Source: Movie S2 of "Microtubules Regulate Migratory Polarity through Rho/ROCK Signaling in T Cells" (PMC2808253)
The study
The authors ask how microtubules and Rho-family signalling contribute to the shape and migration of T cells. They treat cells with drugs that stabilise microtubules (taxol) or depolymerise them (nocodazole), film the cells on a surface coated with the integrin ligand ICAM-1, and compare them with untreated cells.

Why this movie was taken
It is the taxol condition of the basic comparison. CCRF-CEM cells, a human acute T lymphoblastic leukaemia line, were pre-treated with 10 µM taxol for 30 min, plated on ICAM-1-coated dishes, and stimulated with 1 nM of the chemokine CXCL12. Cells that had not attached were washed off before filming. It is a single panel of greyscale transmitted-light time-lapse with no fluorescent marker, labelled "taxol". One frame was taken every 15 s; the printed clock runs from 0 to 24 min. The cells were kept at 37°C. No scale bar is visible in the two frames seen.

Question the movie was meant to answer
What shapes do taxol-treated T cells take on ICAM-1 with CXCL12 present, and do they move, and if so how?

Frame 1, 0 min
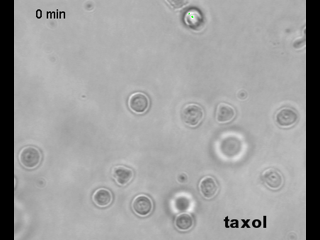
These are human leukaemic T cells resting on ICAM-1, the ligand that their integrin LFA-1 grips, while CXCL12 signals through CXCR4. In migrating T cells generally, chemokine signalling raises integrin adhesiveness and breaks the cell's symmetry: Rac and Cdc42 drive actin protrusion at the front, while RhoA, ROCK and myosin II contract the rear into a uropod. The microtubules usually radiate from a centrosome behind the nucleus and can tune this balance, partly by holding Rho activators such as GEF-H1 in check. Taxol keeps the polymer but suppresses its dynamics, so the experiment asks whether a T cell can polarise and crawl when its microtubules cannot remodel normally.

At the start, most cells are unpolarised: they are round or slightly oval, with no distinct leading edge or uropod. A few have begun to break symmetry. One is flattened along one side, one is roughly triangular, and one has a small irregular bulge at its margin, probably early actin-driven protrusion. Three cells lie clearly out of the focal plane, two with wide bright halos and one refractile, so they are probably still above the ICAM-1 rather than attached to it. The microtubules are unlabelled, and a single frame cannot tell whether these shapes are transient or lead to movement.

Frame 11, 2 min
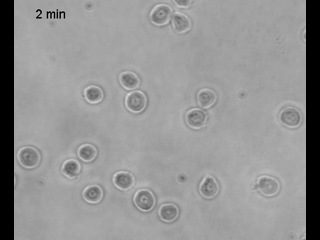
Two behaviours appear over these two minutes: cells are still landing, and some settled cells change shape or shift position without elongating. The haloed cells noted earlier look like cells drifting in suspension. Several come down and settle, so the added cells are late arrivals rather than migrants from elsewhere.

One settled cell sends a narrow projection from its margin, then shortens it to a small knob while its body edges toward that side. A trailing uropod would instead extend away from the direction of movement. The lobed cell rounds up almost in place, so its irregular margin was transient. This suggests that local actin protrusion and cortical contraction persist without a stable front and rear. Altered microtubules could leave Rho-family signalling poorly organised, but these cells have also had little time on ICAM-1, and nothing here separates the two.

The triangular cell shifts by about one diameter, staying compact, and a round cell moves nearly as far. Both could be crawling, but several weakly attached cells shift the same way, so residual flow may contribute.

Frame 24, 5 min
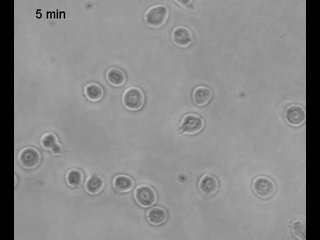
Some cells are now crawling, though most stay compact and none forms a long, stable front-rear axis. Neighbours part in different directions while the large cell near the edge stays put, so the residual flow suggested earlier cannot explain most of this movement.

One small round cell travels about two diameters at a fairly steady pace, then slows as its body pinches into two lobes, with a thin fibre trailing behind it. That tail probably marks LFA-1 adhesions that have not let go while actomyosin contracts the rear. A bleb or a new protrusion at that side is also possible. Because the cell had already travelled while round, motility does not require prior elongation here.

Another cell pushes out a ragged protrusion on the side toward which it shifts, suggesting actin assembly at its front. The cell with the knob absorbs it and rounds up, so protrusions can still be short-lived. Taxol therefore permits movement, but polarity seems brief and varies between cells; any microtubule or Rho cause remains inferred.

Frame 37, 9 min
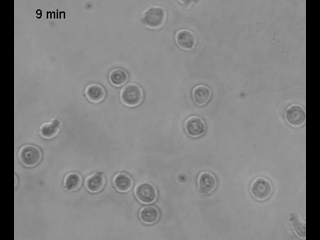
The cells keep making protrusions but do not hold them in one place, so most remain compact and move less than half a diameter in four minutes. The two-lobed cell draws in its fibre and second lobe within about two minutes while its body moves away from them, which favours a detaching rear tail over a new front. It then stretches sideways, becomes angular and pushes out a lobe at about a right angle to the old tail, ending less than a diameter from its start. The new pole therefore does not simply form opposite the old rear.

A small neighbour extends a spike and largely reabsorbs it, hardly moving. The large upper cell protrudes on one side, withdraws, then roughens on the other. The ragged protrusion I read earlier as a front was also temporary: that cell retracts it and rounds up, edging slightly away.

Actin assembly and actomyosin contraction thus probably still work, but in most cells no side stays dominant. Excess RhoA signalling is one possible reason: in fibrosarcoma cells, paclitaxel releases GEF-H1 from microtubules and activates RhoA, though more weakly than nocodazole (PMC13751295). Whether that happens in these T cells is unknown, and without an untreated comparison taxol's contribution remains unproven.

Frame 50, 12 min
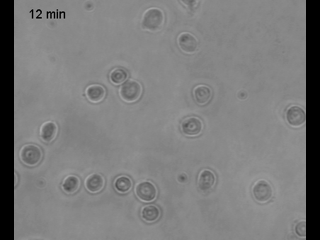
The cells keep breaking symmetry, but each new pole collapses within a minute or two, before it can carry the body forward. The two-lobed cell enlarges its lobe behind a narrow neck. Between about 10 and 11 min the lobe turns ragged, shrinks to fine fibres and disappears; the cell rounds up, then tapers at nearly the opposite end, with little net movement. Those fibres are probably residual LFA-1 attachments, so they can mark any retracting protrusion, which weakens my earlier use of a fibre to identify a rear.

In the row below, one cell raises a spike that thickens and is absorbed as it rounds up. The cell at the far end of that row, two places along, pushes out a cone around 11 min, then mostly withdraws it, shifting only slightly. The corner cell also retracts its long process and rounds.

The two-lobed cell's successive poles suggest that it can still select a side but not maintain it. Perhaps taxol-altered microtubules cannot reinforce that choice, or adhesion is too weak; the movie alone cannot separate these.

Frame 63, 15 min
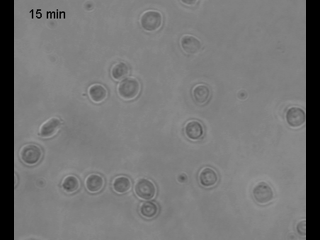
The cells are switching polarity rather than failing to polarise: one pole collapses and the opposite one takes over. The tapered cell extends its pointed end into a lobe that reaches its large round neighbour by about 13 min. It then shrinks this lobe to ragged fibres and, with a remnant still attached, sends out a spike at the far end. That spike broadens into a ruffled protrusion, leaving the cell clearly elongated, yet its body has shifted only about a quarter of a diameter.

The central cell does much the same, withdrawing a lobe before protruding on roughly the opposite side and rounding up. Such alternation could arise if rival sites compete for a limited pool of Rac activators or actin, or if contraction pushes cytoplasm toward the weaker end. The ragged tips favour actin and adhesion over simple blebs. Taxol may prevent microtubules from stabilising the winner, but that is a guess. Many cells stay round, so responsiveness or adhesion also differs.

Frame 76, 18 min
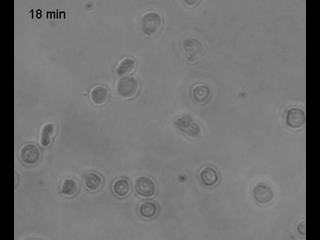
The switching cell reverses again along nearly the same axis. Its ruffled pole grows until about 16 min, then collapses to a small knob as a spike appears at the opposite end. By between 17 and 18 min the spike has become a broad lobe almost touching the large round neighbour, as it did near 13 min, and the cell then pinches at its middle. Its far pole reached furthest near 10 and again near 16 min, so the body swings to and fro by about half a diameter on a cycle of roughly 5 to 6 min. This looks like an oscillation, perhaps because residual adhesions or cortical actin at the old pole help restart protrusion. Contraction squeezing cytoplasm from end to end could also contribute.

The round cell in mid-field now polarises most strongly. It elongates, its outline grows by roughly a quarter and it extends a broad, ragged front, with its body following by nearly half a diameter. This suggests Rac-driven actin assembly with enough integrin grip to spread, so taxol does not prevent broad spreading or an elongated shape. Whether this front lasts is not yet clear. The upper small cell, pressed against a large round one, has also elongated, to about twice as long as wide. Most other cells remain round or only slightly deformed.

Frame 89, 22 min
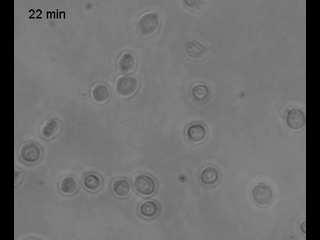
The mid-field cell loses its front, so even the broadest protrusion in this movie lasts only a few minutes. Its ragged front narrows at about 19 min and shrinks to a fibre by 20 min. The cell then rounds up, its outline shrinks again and its centre settles about half a diameter back from the former front. Since the body recoils rather than following, the front's adhesions probably gave way before the rear's, with cortical actomyosin pulling the cell together. The grip that let this cell spread was therefore brief.

The switching cell withdraws its lobe from the large neighbour and points the other way by 20 min, its body reaching the far end of its swing at about 21.5 min. That is 5 to 6 min after the previous far turn, so the timing holds, but its protrusion on this side is now only a blunt end: the rhythm continues while the poles weaken. The small cell above another round cell elongates until about 20 min, to about three times as long as wide, swings its axis and shortens. The end cell of the row below raises and absorbs spikes on two different sides.

Protrusion and retraction thus remain active, but the cells gain little ground. Why poles fail, whether through altered microtubules or weak adhesion, remains unresolved.

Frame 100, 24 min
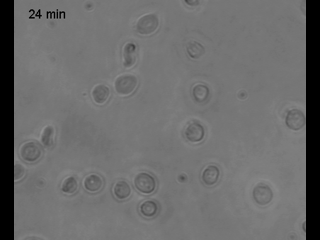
The upper small cell, until now pressed against a large round neighbour, pulls away from it. It compacts and ruffles along its outer margin at 22 to 23 min, then stretches away from the neighbour and narrows at the waist. The far lobe broadens and puts out a short spike, then compacts by 24 min. The cell had not rounded up fully beforehand and no daughters separate, which argues for cortical actomyosin contraction rather than division. The body follows by about half a diameter, so protrusion and rear release can briefly cooperate.

The switching cell, to its lower left, starts another half-cycle. It swings back by over a third of a diameter toward its own round neighbour, narrows, bends and lies against it at 24 min. This is its third approach, after those near 13 and 19 min, so its rhythm of 5 to 6 min persists even though its protrusions have become smaller. A further cell, cut by the field edge, edges into view beside the same neighbour. The mid-field cell becomes briefly angular but builds no new broad front, and most others stay round.

Across the movie, taxol-treated cells still protrude, contract and sometimes crawl, but they are mostly compact, and their short-lived poles yield little net travel. Stabilised microtubules may fail to sustain a dominant pole; showing that requires the untreated cells.

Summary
T cells crawl when CXCL12 signalling helps choose a front, actin pushes it out, LFA-1 grips ICAM-1 and actomyosin releases the rear. Here, with microtubules stabilised, these steps rarely stay coordinated. From 0 to 5 min, cells settled and a few moved a diameter or more. From then on, a two-lobed cell repeatedly retracted one pole and protruded at another; from about 10 min it swung along one axis by up to half a diameter every 5 to 6 min, with little net travel. The mid-field cell built the broadest front at 18 min, then lost it and rounded up by about 20 min. The upper small cell elongated from about 14 min and moved over one diameter between 12 and 24 min, finally pulling clear of its large neighbour, so some travel is persistent.

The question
Taxol-treated cells are mostly round or oval (0, 5, 12 and 24 min). A minority elongate, pinch or spread a ragged front (18 and 24 min), without holding a long front and uropod. They do move, but modestly: from 5 to 24 min most of the sixteen cells followed end within about half a diameter of where they were, and only one clearly exceeds a diameter. Some travel while compact, one small cell travels while repeatedly changing shape, and others protrude and retract nearly in place. Surface specks stay fixed and cells move in different directions, which argues against drift after 5 min.

The paper's untreated movie (S1) differs: several cells there are elongated with a ragged front and narrow tail, one keeps its front on the same side for over 15 min, and about four of nine exceed a diameter, one of them by more than four. Some untreated cells also stay round, and this is one field each, so the comparison supports a taxol effect without proving it. How taxol would act remains open. Taxanes can release GEF-H1 and activate RhoA in other cells (PMC13751295), yet T cells given another stabiliser, zampanolide, crawled normally on a chemokine-coated surface (PMC8218694). The movie shows neither microtubules, Rho activity nor adhesions.

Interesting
1. One cell swings between poles along nearly one axis, approaching its neighbour near 13, 19 and 24 min. Rival fronts may compete for Rac activators or actin, or contraction may drive cytoplasm between ends. The timing is regular over more than two cycles, but in one cell only, and its reach shrinks. Track many cells with Rac and RhoA biosensors, with and without ROCK inhibition.

2. Several compact cells creep slowly in consistent but different directions between 5 and 24 min. One near the top covers about a diameter while putting out short, brief protrusions mainly on its leading side; in others, including the large cell beside the upper small one, traction may come from protrusions hidden beneath the body. Displacement is fairly certain, mechanism unknown. Image the contact by TIRF or interference reflection, with LFA-1 blockade and actin inhibition.

3. The mid-field cell's body recoils by about half a diameter as its front fails after 18 min, suggesting that front adhesions yield before rear ones. I am confident of the recoil, less of the adhesion order. Image LFA-1 with traction-force microscopy, and vary ICAM-1 density with and without taxol.

